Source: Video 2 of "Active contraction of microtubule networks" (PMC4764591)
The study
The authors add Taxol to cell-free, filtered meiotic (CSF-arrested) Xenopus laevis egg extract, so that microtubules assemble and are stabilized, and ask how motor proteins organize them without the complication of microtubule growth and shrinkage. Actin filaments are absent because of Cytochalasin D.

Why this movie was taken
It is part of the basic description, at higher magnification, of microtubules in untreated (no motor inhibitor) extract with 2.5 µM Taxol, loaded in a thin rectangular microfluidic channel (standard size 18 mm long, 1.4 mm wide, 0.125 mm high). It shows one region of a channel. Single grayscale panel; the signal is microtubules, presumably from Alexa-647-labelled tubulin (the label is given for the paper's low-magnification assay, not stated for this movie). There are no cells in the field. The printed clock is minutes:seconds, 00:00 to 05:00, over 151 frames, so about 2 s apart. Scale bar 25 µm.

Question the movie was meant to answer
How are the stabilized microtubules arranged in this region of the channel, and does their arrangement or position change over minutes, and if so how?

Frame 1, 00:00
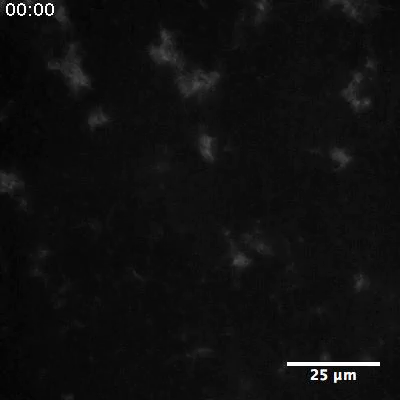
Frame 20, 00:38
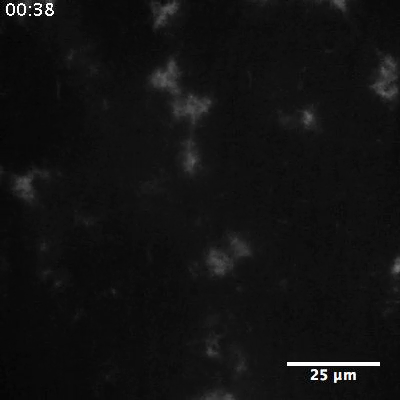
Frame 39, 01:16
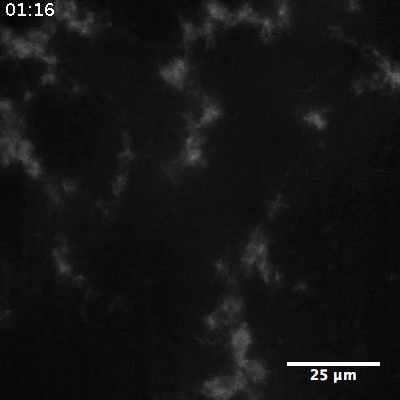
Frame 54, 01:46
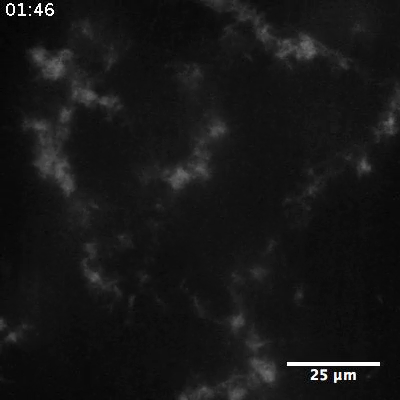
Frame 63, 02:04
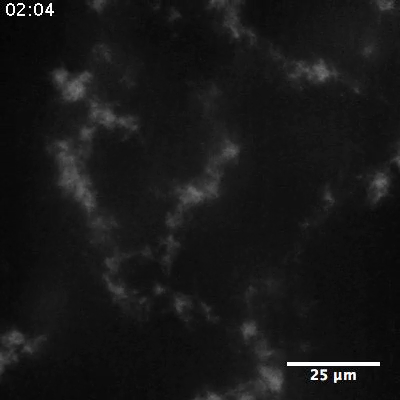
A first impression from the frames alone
One microtubule clump travels toward the central group, stops, and turns back before it joins the diagonal chain. Seen: in the first 38 s the clump moves about 14 µm up and toward the centre, with a faint strand on its leading side at 00:24-00:34. It nearly stops around 00:50-01:00, then moves back outward and down by 01:16 as aligned polymer appears and becomes the diagonal chain. Nearby edge clumps move outward while it moves inward. Inference: the clump may have been reeled in along one bundle, then recaptured by a stronger set of links, so links may compete before one connected network wins. Established knowledge: motors pulling along crosslinked bundles in meiotic extract can move clusters in this way. Swirling fluid or motion in depth could also turn it.

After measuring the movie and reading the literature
One microtubule clump turns back, cause unresolved
In frog-egg extract, one microtubule clump travels about 16 µm, pauses and comes back about 4 µm before fading from view; only one of seven other tracked clumps turned at the same time, and the movie cannot tell whether new links, a shifting network or fluid turned it.

In frog-egg extract, dynein pulls stabilised microtubules into aster-like clumps that join a contracting network (source paper). Do links compete for a single clump? The needed tests (force, polarity, depth, fluid motion) cannot be run on this movie, so cause stays open.

The trip is real, in one clump. It moves about 15.5 µm up and left in 46 s, stays almost still until 64 s, then returns about 4.4 µm right and down by 80 s. Two tracking methods agree. A faint strand points ahead of it at 24-34 s. It nears the upper trio members but slides past the lowest.

It was not seen to join the diagonal chain. It loses more than half of its peak brightness between 74 and 86 s while separate chain pieces appear below and right of it. Chain signal in the plane rises at 72-80 s, after the turn, and has mostly left that region by 136 s. Movement in depth would explain this, but the fading shows no clear blur, so loss of material is equally possible.

Is the turn collective? Mostly not. Only 1 of 7 other tracked clumps, the one at the foot of the future chain, turns within 10 s; two turned 20-32 s earlier and four never moved leftward appreciably. Sideways velocity is correlated with other clumps, but much of this is common trend and fast jitter, which stage vibration could cause. Vertical velocity is not shared, and about 3.4 µm of the return is relative to neighbours. Whole-field drift is excluded as the whole cause.

Local recapture therefore remains possible. A thin strand on the lower-right side is well above background at 62 s, borderline at 64 s and gone by 66 s. It coincides with the turn but disappears before most of the return, and the left strand is still detectable as the clump turns. It may be a link or a filament sweeping through the plane.

In Video 1, the only other opened movie that resolves asters, no pair makes a comparable turn (0 of 1 usable movie). Videos 3 and 4 cannot test it.

The source paper reports large-scale motion lasting tens of seconds and prints this field in Figure 1E, without mentioning the turn. Asters pulled through connecting networks are known in purified systems, and aster motion coupled to cytoplasm in extract. My best guess is a pull shared by the two clumps flanking the future chain (about 40%), then local recapture (30%) and swirl (22%). Z-stacks, beads and many clumps would decide.

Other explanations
1) Local recapture, the first reader's reading (about 30%). For: strand at lower right at frames 32-33, at the turn; reversal relative to neighbours; 6 of 7 others do not turn; strand toward the upper-right edge clump at frames 41-44. Against: that strand is seen in two frames only and is gone by 34 while most of the return follows; the left strand remains detectable through frame 35; n = 1.
2) Passive swirl or shear of extract (about 22%). For: neighbours move different ways (E, F outward, P up, B and C down). Against: strands are seen; untestable without beads.
3) Two clumps crossing the focal plane or tracker switching (about 5%). Against: frame-to-frame correlation mostly 0.94-0.99 to frame 45, two trackers agree.
4) Stage drift alone (about 3%). Against: displacement differs among clumps.

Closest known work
Nearest: PMC4764591 (source, opened): same movie, large-scale aster motion and coalescence, model of aster cores pulled together. Left as new: only the track of one clump with a 4.4 µm turn-back.
PMC10014072 (opened in passages): purified kinesins; two asters joined by an activated network are pulled together, speed scaling with length. Same link-pulls-aster kind; no turning back in passages read.
PMC7759381 (opened in passages): Xenopus interphase asters co-move with cytoplasm, with counter-flow between asters and oscillation on dynein-coated glass; actin intact, MTOC-based.
PMC9835929 (opened in passages): kinesin-4 asters merge into wormlike structures; purified system.
PMC11383436 (opened in passages): contraction with local motor-driven diffusive-like spread; purified kinesins.
PMC4764552 (opened, Insight): summarises the source; nothing on single clumps.

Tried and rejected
My first version said neighbours turn at about the same time; a per-clump test found 1 of 7, so it is withdrawn. Slow x-velocity correlation: above the largest shifted value in every grouping tried, but shifted values are also high, so treated as weak. Centroid tracking jumped or locked on other features for some clumps, so patch correlation was used. Pure stage drift rejected. Duplicate frames: none. Chain formation as the trigger: in-plane signal comes after the turn. Automated strand length depended on threshold and is not used; the ray test missed the lower-right strand among its top three directions, and a path test with background null found it at frame 32 and borderline at 33. Defocus versus loss of material: inconclusive.

